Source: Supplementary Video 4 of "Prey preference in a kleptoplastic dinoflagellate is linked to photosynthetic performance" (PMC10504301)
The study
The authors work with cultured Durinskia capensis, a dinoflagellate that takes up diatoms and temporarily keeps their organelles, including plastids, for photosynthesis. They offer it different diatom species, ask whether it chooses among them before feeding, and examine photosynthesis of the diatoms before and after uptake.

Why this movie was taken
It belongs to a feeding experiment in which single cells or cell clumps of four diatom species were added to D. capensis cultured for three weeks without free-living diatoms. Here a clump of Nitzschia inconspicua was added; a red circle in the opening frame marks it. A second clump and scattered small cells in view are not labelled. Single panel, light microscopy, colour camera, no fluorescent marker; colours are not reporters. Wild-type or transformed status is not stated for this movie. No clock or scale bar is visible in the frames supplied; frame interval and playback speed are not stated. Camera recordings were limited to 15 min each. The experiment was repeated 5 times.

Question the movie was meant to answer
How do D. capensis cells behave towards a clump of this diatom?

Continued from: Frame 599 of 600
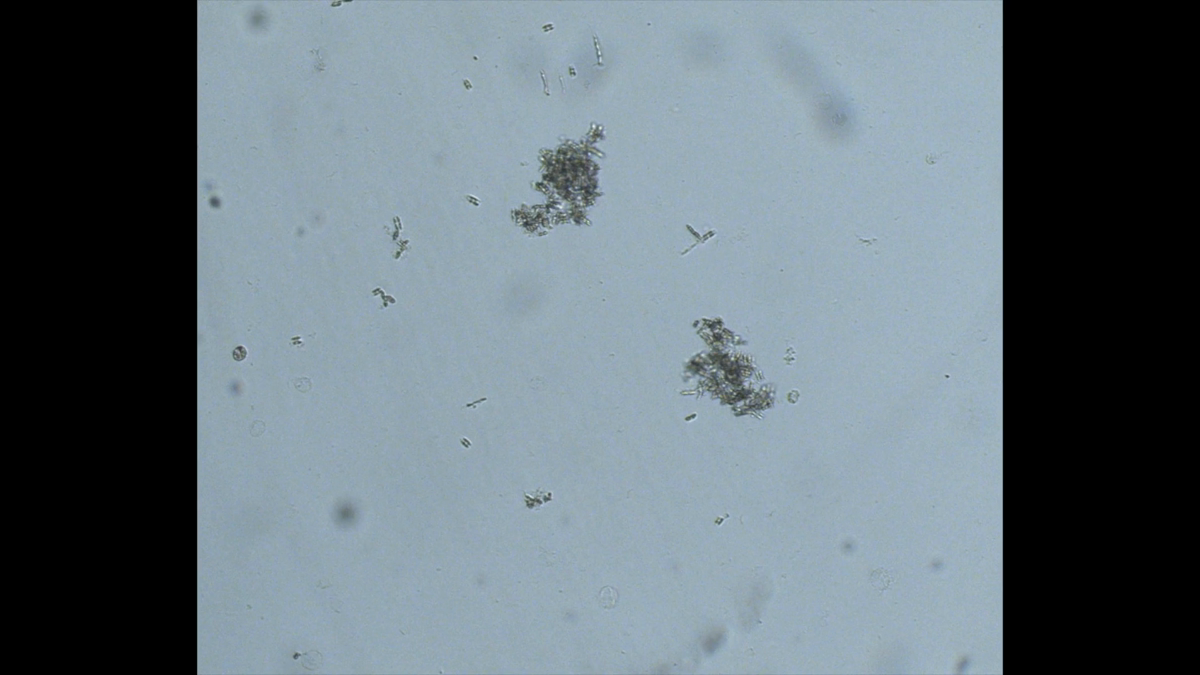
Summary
*Durinskia capensis* swims with flagella and is known to draw organelles out of diatoms through a peduncle, leaving the frustule, and to keep the plastids for weeks [PMC6642167]. No clock is visible, so times are frames; each image is held for three frames, giving about 200 distinct ones. From frame 1 a rounded cell, plausibly *D. capensis*, lies on the marked *Nitzschia inconspicua* clump while others swim on unrelated headings. A second slows as it nears and joins by frame 83, backs out by 95 and returns by 121. From 137 to about 341 the two work over the clump's surface, tip and edges, with short excursions and returns; which is which is slightly uncertain where they overlap diatoms. The first leaves for open water by about 390 and is far off by 497. The other roams over the clump out of focus (about 346–380 and 433–475), twice visits a small free diatom (514, 529), then leaves. Visits to the unlabelled clump are brief (61–94, 238–244). Uptake is never visible, and both clumps persist. A slide shift at 595, with a probable time skip, breaks tracking; the movie ends with cells dispersed.

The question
Cells approach this diatom, but only a few stay, and none visibly feeds or gathers others. Two cells remained near the marked clump for much of the movie (121, 259), one until about 529, and by 575–599 no visible mobile cell was left. Most swimmers passed or departed. Absence of a crowd is clear; absence of feeding is less so, because a peduncle is not resolved and cells overlapped diatoms. The authors' caption calls these contacts attacks followed by departure without feeding, and the visits fit that. The study's other recordings help: under the same starvation, a *Nitzschia captiva* cell was held against an attacker, which a second cell joined, whereas a single *N. inconspicua* cell drew no attack. So the starved culture can feed, and this clump, unlike a single cell, does draw close visits. Outright rejection of the species remains unproven: earlier co-culture with *N. inconspicua* kept *D. capensis* plastids intact [PMC6642167], so feeding may need more time.

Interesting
1. Two cells made repeated leave-and-return loops (121, 169, 259). Surface chemicals could renew inspection, but a neighbour or simple hydrodynamic trapping at a surface could too. The loops are fairly certain, the cause is not. Compare live clumps, killed clumps and inert bead clumps, with and without diatom filtrate.

2. Visits differed greatly in length between cells, from a halt of a few images on the unlabelled clump (61–67) to a stay of most of the movie. Cells may differ in hunger or plastid condition, though few were seen and chance could explain it. Confidence is low. Track many cells, measuring plastid fluorescence and time since feeding.

3. Some rounded bodies never swam. The clump's neighbour held its place throughout, moving only with the slide. A pigmented cell near the side stayed put from frame 1 to 593, yet after the skip a probable match lay about one cell diameter off relative to a nearby diatom. The first could be a dead cell, the second a live resting or dividing one. Immobility is clear, physiology is not; viability and nuclear stains with longer recording would test this.

